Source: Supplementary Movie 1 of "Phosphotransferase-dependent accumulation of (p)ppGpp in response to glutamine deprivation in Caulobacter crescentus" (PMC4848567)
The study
C. crescentus divides asymmetrically into a motile swarmer cell, which is in a non-replicative G1 phase, and a sessile stalked cell, which starts replicating DNA at once. The authors ask how nitrogen availability is sensed and linked to the alarmone (p)ppGpp and the cell cycle. SpoT is the species' single enzyme that both makes and breaks down (p)ppGpp.

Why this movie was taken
To compare live motility of three strains in complex peptone yeast extract (PYE) medium. Three labelled panels side by side: wild-type (left), ΔspoT, an in-frame deletion of spoT (middle), and spoTD81G, a point mutation in the hydrolase domain of SpoT (right). No fluorescent marker is mentioned; cells appear as small dark bodies on grey. The blue circle and cross in each panel are an overlay that the paper does not explain. No clock or scale bar is visible in the frames supplied; frame interval, duration and magnification are not stated. The movie was made with video capture software.

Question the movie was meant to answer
How does cell motility compare among the three strains in this medium?

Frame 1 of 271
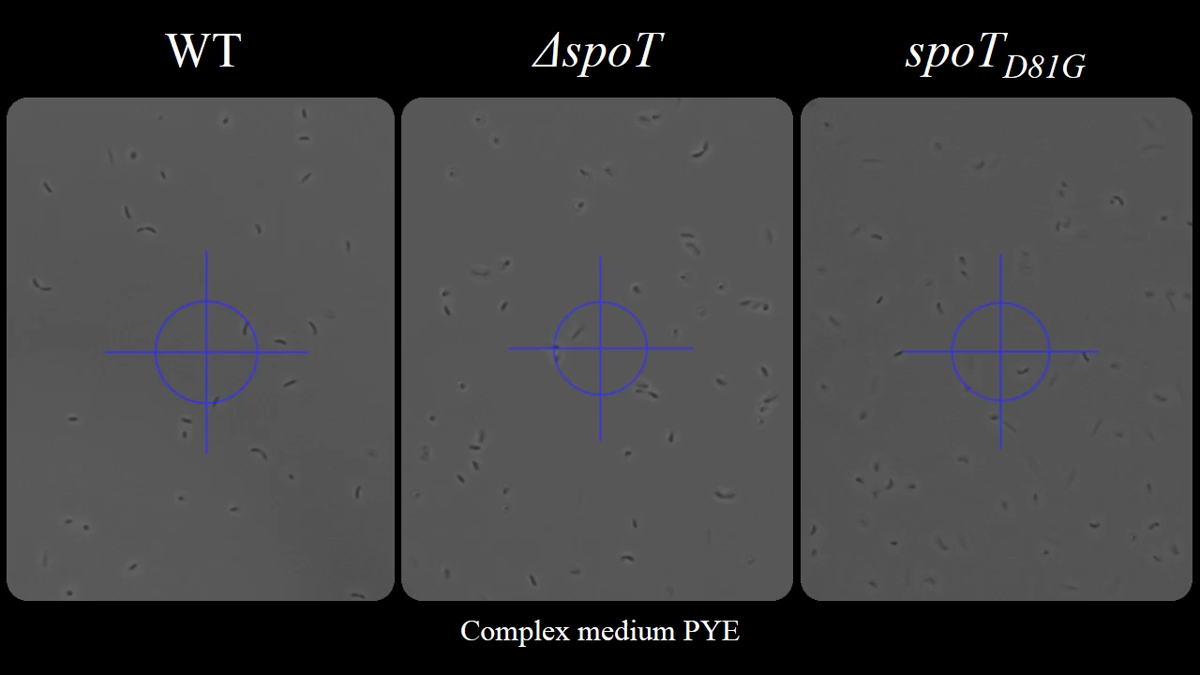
Each Caulobacter cell here sits somewhere in a cycle that couples movement to DNA replication. From other work, the swarmer cell swims with a single rotating polar flagellum while held in G1; it then sheds the flagellum, builds a stalk at that pole and begins replicating. The late predivisional cell assembles a new flagellum opposite the stalk, so it can swim too before it divides. The share of swimmers therefore roughly reports how long cells stay in the flagellated stages. (p)ppGpp is known to prolong the swarmer phase. Deleting spoT removes the only enzyme that makes it, whereas D81G probably cripples its breakdown and lets it accumulate, even in rich PYE. If so, spoTD81G should hold more swimmers, and ΔspoT the same as wild type or fewer.

The wild-type population is growing asynchronously: short single crescents lie among long, bent cells, some apparently pinched at the middle as predivisional cells are. ΔspoT also mixes short and long cells. The spoTD81G cells look mostly short, and many are faint, probably lying at other depths, which would fit a G1-rich, free-swimming population but does not prove it. Flagella and stalks are not resolved, and a single frame cannot show who is swimming; that needs displacement over time.

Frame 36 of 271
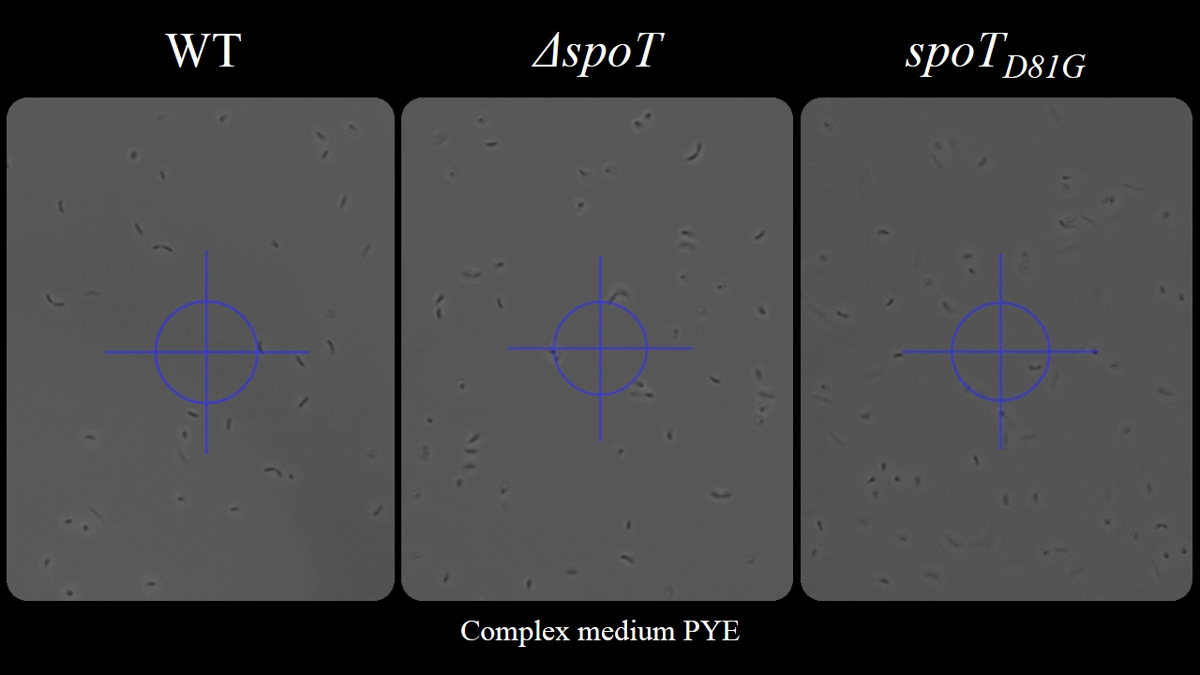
Two kinds of movement separate here. In wild type, many cells, including long bent ones, shift together in the same direction by similar amounts, so liquid is carrying them. Several small cells in the same field stay put, probably held to the glass, perhaps by the adhesive holdfast at the stalk tip. One cell below the crosshair changes angle without leaving its place, as a tethered cell could by flagellar rotation or by Brownian jostling. Only a few faint, streaked cells come and go independently, as swimmers would.

A ΔspoT cell swims from near the field's edge to the top of the circle, and a few blurred cells cross on other courses, so losing SpoT has not abolished swimming. Most other ΔspoT cells only shift together by less than a body length. In spoTD81G, the distinct cells also shift together, but dozens of short, blurred tracks run in all directions between them. At any moment about eight spoTD81G cells move independently, against about three in wild type and two in ΔspoT. This supports a larger swimming fraction in spoTD81G, consistent with (p)ppGpp prolonging the flagellated G1 stage, though neither (p)ppGpp nor DNA content is measured here.

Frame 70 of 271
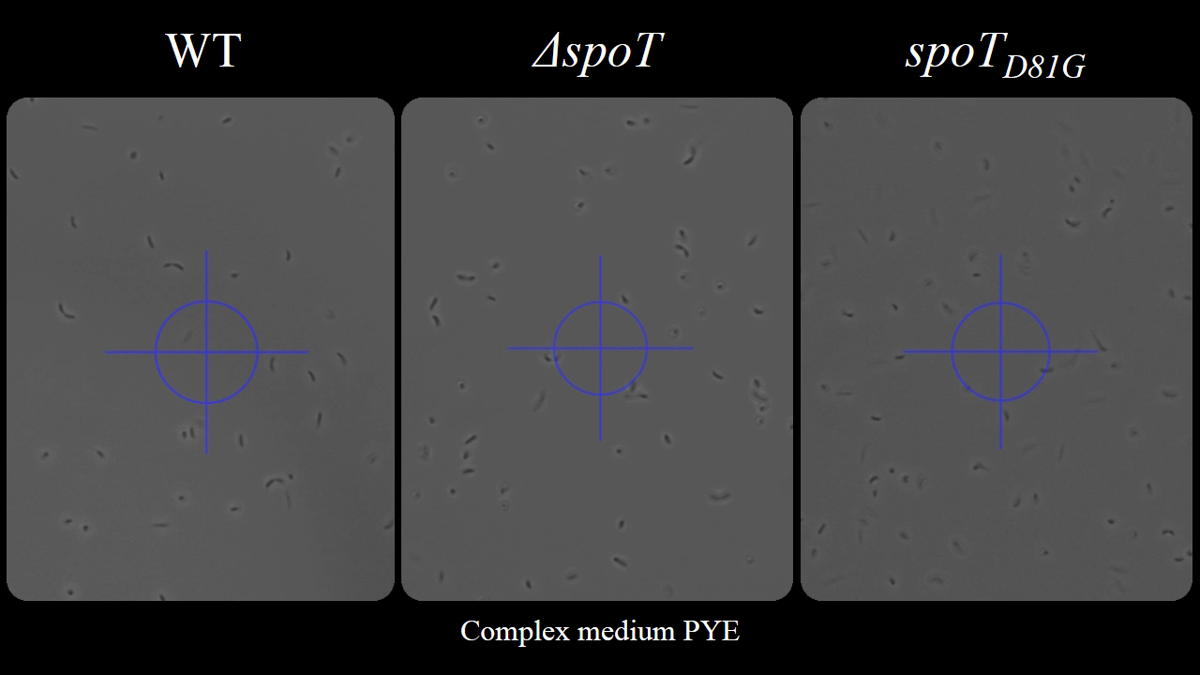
The three strains seem to differ in how many cells swim, not in whether the flagellar motor can work. In wild type, one blurred cell crosses steadily past a pair of stuck cells, covering several body lengths while the long bent cells creep together by about one of their own lengths. It is probably a swarmer driven by its polar flagellum. Another small wild-type cell swims in from the side as a faint streak, then sharpens and stops above the circle while its neighbours keep drifting, so it has probably touched down on the glass. In other work, Tad pili make such first contacts, and these can be transient [PMC6581867].

The ΔspoT cell that reached the circle now swims across it, past a stuck cell and out the other side; a second swimmer passes near the field's edge. The other ΔspoT cells hold place or shift slightly together. In spoTD81G, the distinct cells mostly stay or drift by less than a body length, while about twelve fainter cells at a time move independently, against about six in wild type and one or two in ΔspoT. No division or change of stage is evident, so this looks like a standing difference in cell-cycle composition, probably from prolonged G1 under high (p)ppGpp. Weaker surface attachment in spoTD81G could also contribute, since the movie does not identify cell stage.

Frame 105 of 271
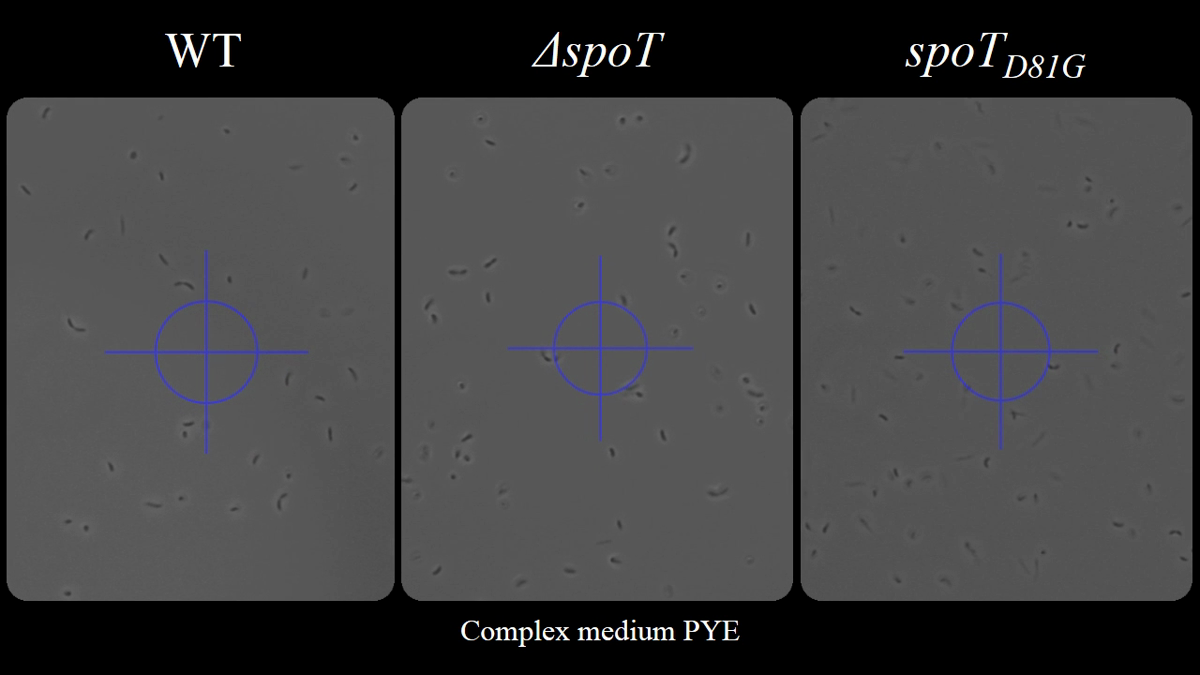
Wild-type cells are clearly using working flagellar motors. Two blurred cells cross many body lengths in opposite directions, one out of the crosshair circle and away, the other past a stuck cell, so a common flow cannot be carrying both. A long, more distinct crescent also enters and advances at an intermediate, steady speed along an evenly weaving path while its curve flips from one side to the other. In other work, swimming Caulobacter bodies roll opposite to their flagellum; this cell is probably doing that, though faster local flow could tumble it. Its stage cannot be read.

The cell that stopped above the circle keeps its exact place while the drift carries its neighbours by one to two body lengths, so it is held. Below the crosshair, a small cell keeps swinging around beside a stuck neighbour, as if anchored at one end, perhaps by its holdfast. Most other wild-type cells only drift or stay fixed.

In ΔspoT, the swimmer that crossed the circle continues to the far edge, and another cell crosses near the bottom of the field, while the rest make small shared shifts. In spoTD81G, stuck or slowly drifting cells persist among about twelve independently moving cells at a time, against about four in wild type, again favouring a larger swimming fraction.

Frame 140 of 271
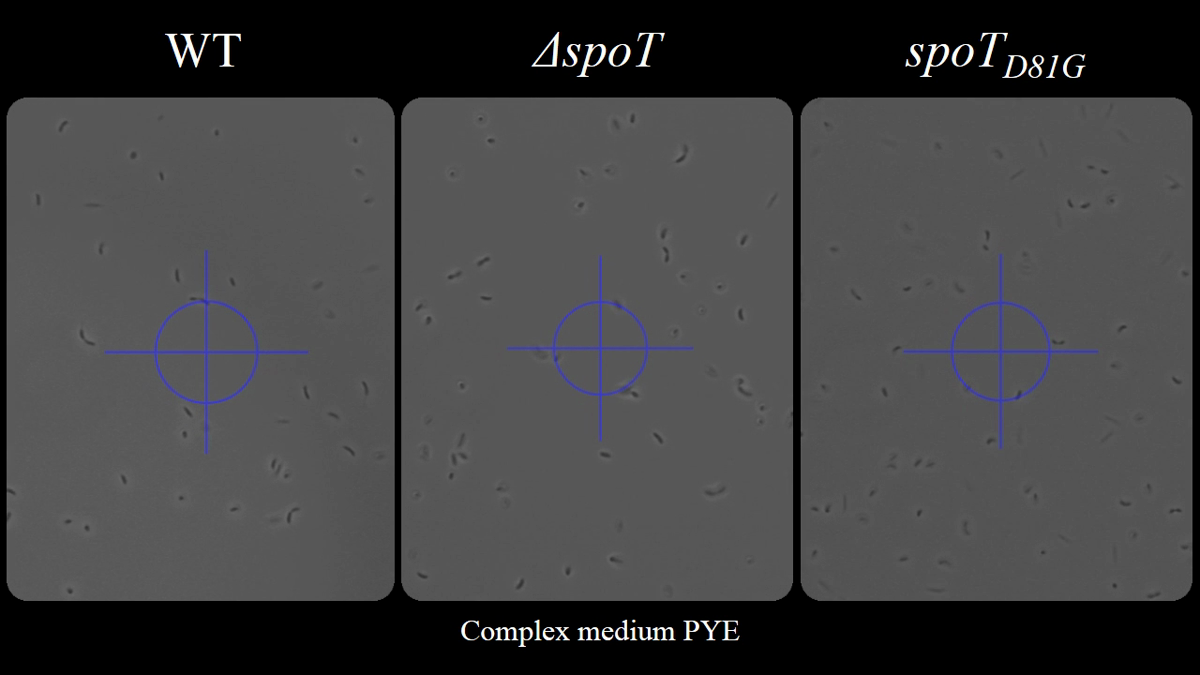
Swimming and passive drift separate more cleanly here. In wild type, the steady crescent continues past a stuck cell and goes on well beyond it, flipping its curve and then turning nearly end-on to its earlier course beside a drifting neighbour. Nearby cells together move only a fraction of its distance, so it is probably propelling itself and rolling, although bulk flow at another depth is not excluded. A faster, blurred cell probably takes a curved path past the long crescents. The cell that stopped above the circle still holds its place. The pivoting cell below the crosshair keeps reorienting and inches against the drift without leaving its spot, so its attachment is loose or flexible. In other work, Tad pili can walk weakly attached swarmer cells against flow [PMC6581867], but pili cannot be seen here.

ΔspoT cells again mostly shift together, with about one independent swimmer at a time. In spoTD81G, many distinct cells, including a close pair, also move together, so they are being carried. Its numerous faint streaks, about nine at a time, lack that shared displacement, and these favour more swimmers, as a prolonged G1 would produce.

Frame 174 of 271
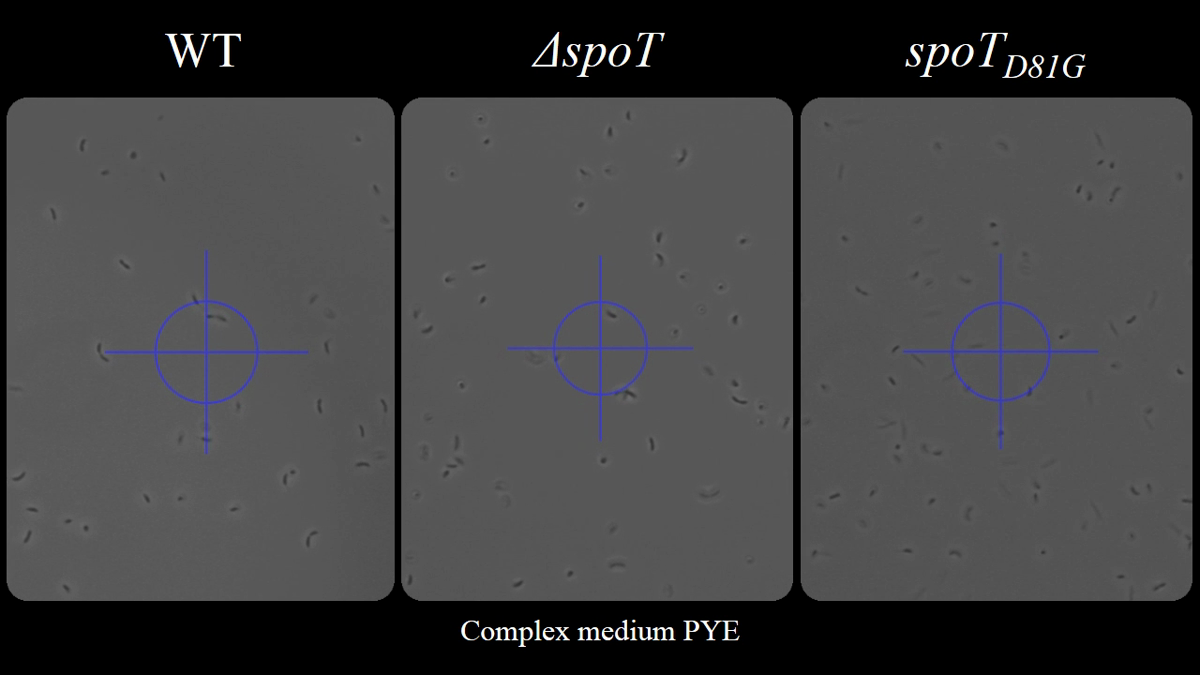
Wild-type swimmers now stand out clearly as self-propelled. One blurred cell crosses the field below the crosshair on a nearly straight path, travelling roughly ten times as far as its drifting neighbours and broadly against their drift, as expected of a swarmer or late predivisional cell driven by its polar flagellum. The crescent followed earlier slides past a drifting cell and continues against the drift, weakening bulk flow as its explanation.

Two held wild-type cells let go. The small cell that had stopped above the circle edges away, then travels through the circle several times faster than the drift and fades. Its long stop was therefore a reversible surface contact, ended by swimming off. The pivoting cell, which had stayed within about a body length of one spot while its neighbours drifted away, now passes its stuck neighbour at the drift's pace. Its loose tether has probably given way, and it is carried rather than swimming.

ΔspoT cells still mostly shift slightly together, with hardly any independent movers. Many distinct spoTD81G cells also drift as a group, but about nine faint cells at a time keep moving independently. More swimmers remains likely there, but their cell-cycle stage is unmeasured.

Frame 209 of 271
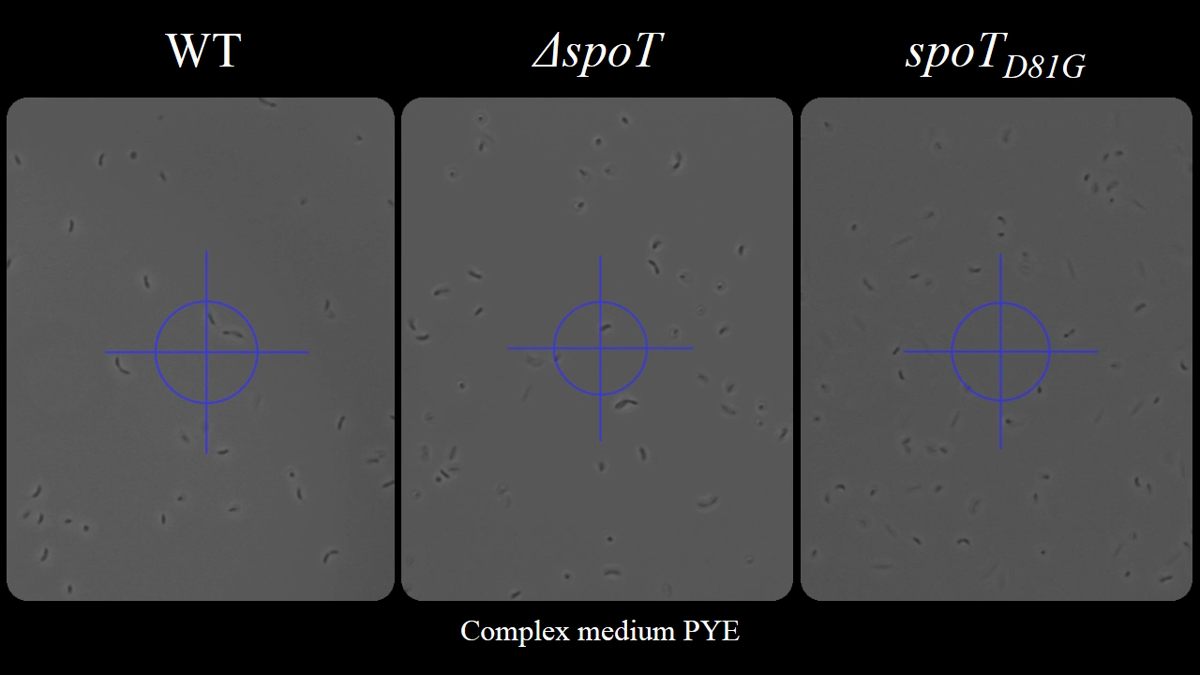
Wild-type swimming continues as separate tracks laid over the drift. A faint cell crosses steadily past one drifting crescent toward the near edge, moving seven or eight times as fast as that neighbour and across the shared drift. On the opposite side, the rolling crescent travels against the drift until it leaves the field. Opposing courses in the same liquid point to flagellar propulsion, probably by swarmers or flagellated predivisional cells. Meanwhile the long crescents in the circle move together, another long cell slides past a small stuck one, and the released cell below the crosshair moves off with them, so these are being carried.

Two faint wild-type cells below the crosshair hardly move, so faintness marks depth, not swimming, and the strain comparison must rest on displacement. On that measure, spoTD81G's distinct cells mostly drift together, but about ten cells at a time move independently, against three or four in wild type, still suggesting more swimmers. ΔspoT mostly drifts slightly, yet one faint cell swims in from the field's edge and crosses the circle, so its few swimmers still have working motors. Nothing here shows whether (p)ppGpp-prolonged G1 causes the difference.

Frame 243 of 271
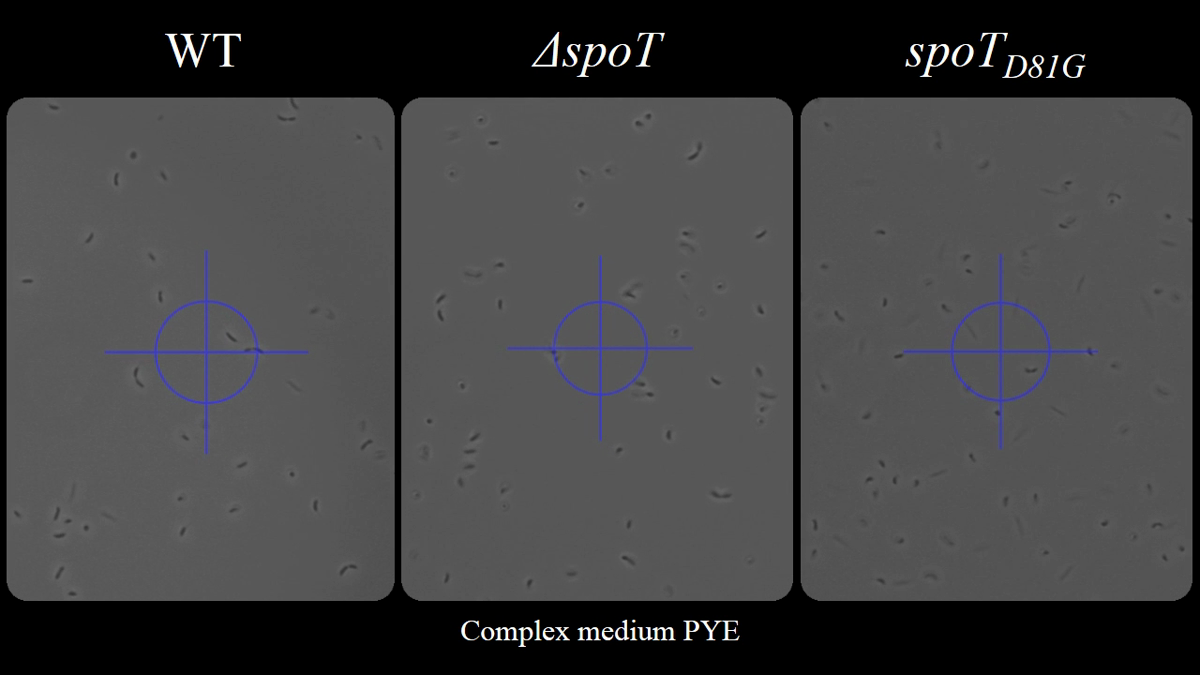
Wild-type motility remains a behaviour of a few cells rather than of the whole population. One blurred cell swims an almost straight path past a drifting crescent, across the circle and out the far side, covering about ten times the distance of the two long cells it passes. A second starts almost as fast on a similar course, then slows markedly as it sharpens beside the crosshair. Its flagellar motor may have paused, or it may have met extra drag or begun to touch the glass; no lasting attachment is shown. Both travel roughly with the drift, so a faster layer of liquid could contribute here, although the opposing tracks seen earlier cannot all be flow.

Both mutant populations return abruptly to their opening arrangement, ΔspoT at frame 211 and spoTD81G at frame 214, because their shorter clips start again while wild type runs on. The group shift of ΔspoT cells, including a close pair, comes mainly from that restart and not from flow. The mutant swimming seen after it, including the ΔspoT cell that swims to the top of the circle, repeats frames 1 to about 30 and adds no independent support for the strain difference.

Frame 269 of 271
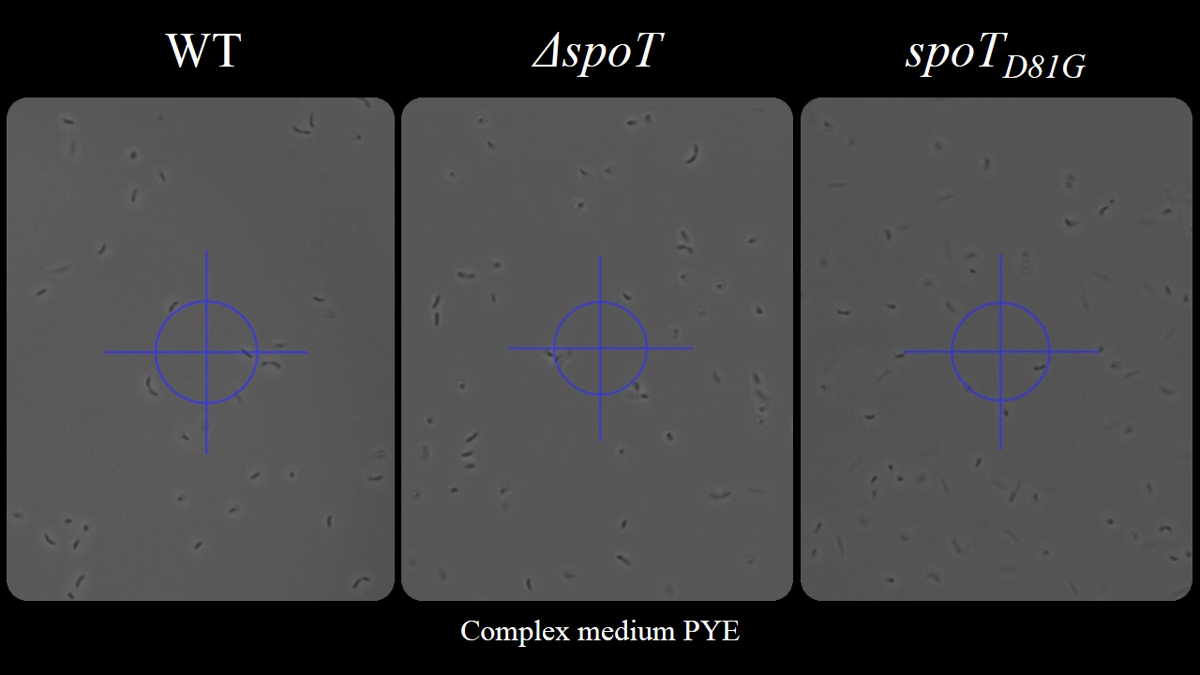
The wild-type swimmers confirm flagellar propulsion once more, because three cells take different courses through the same drifting liquid. A small cell above the circle hardly moves at first, then swims through it and out the far side, covering roughly ten times the distance of the crescent beside it. It is the cell that slowed earlier, so that stop was a pause or a loose contact rather than lasting attachment, a shorter version of the landing and release seen in another wild-type cell. A faint cell heads steadily across the drift, and another approaches the long crescents directly against it.

The mutant populations are still replaying their opening stretch, roughly frames 30 to 58. The ΔspoT cell that leaves the top of the circle and crosses to a stuck cell is therefore the swimmer already followed, and the redistributed faint spoTD81G cells are the same tracks again. They show that both mutants can swim, but add no new evidence. Overall the movie favours more swimmers in spoTD81G, as a (p)ppGpp-prolonged G1 would give, but it measures neither.

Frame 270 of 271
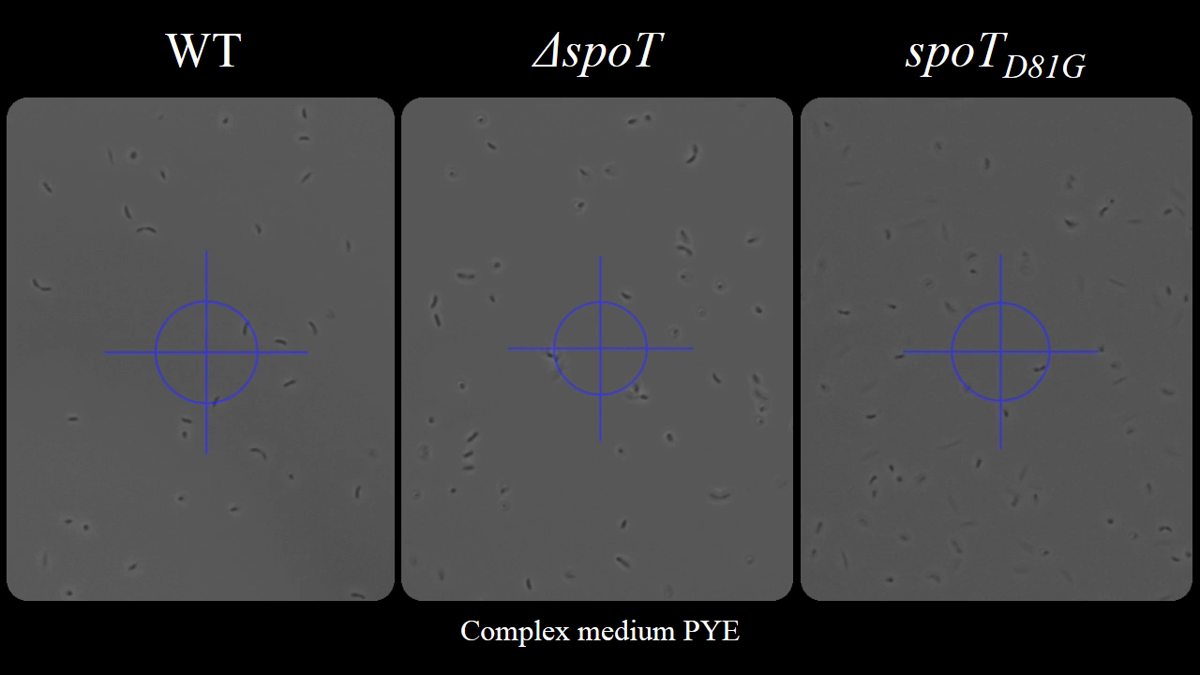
The wild-type cells did not swim into this new arrangement. Every drifting or swimming cell, including the long bent ones, is back in its opening position in one step, while ΔspoT and the distinct spoTD81G cells barely move. The wild-type clip has returned to its first frame, so the change is no evidence of motility.

The jump does separate two wild-type groups. Several small cells, including two above the circle and a few below it, have the same place at the end of the clip as at its start, so they stayed put throughout and are probably held to the glass, perhaps by holdfasts. All the other cells had drifted, swum or let go over the same period.

The three populations restart at different frames, so their recordings have different lengths and may play at different rates. That prevents a comparison of swimming speeds, but it does not by itself explain why many more spoTD81G cells move independently at any moment. More swimmers in spoTD81G remains the likelier reading, although this step adds no support, and neither G1 length nor (p)ppGpp is measured.

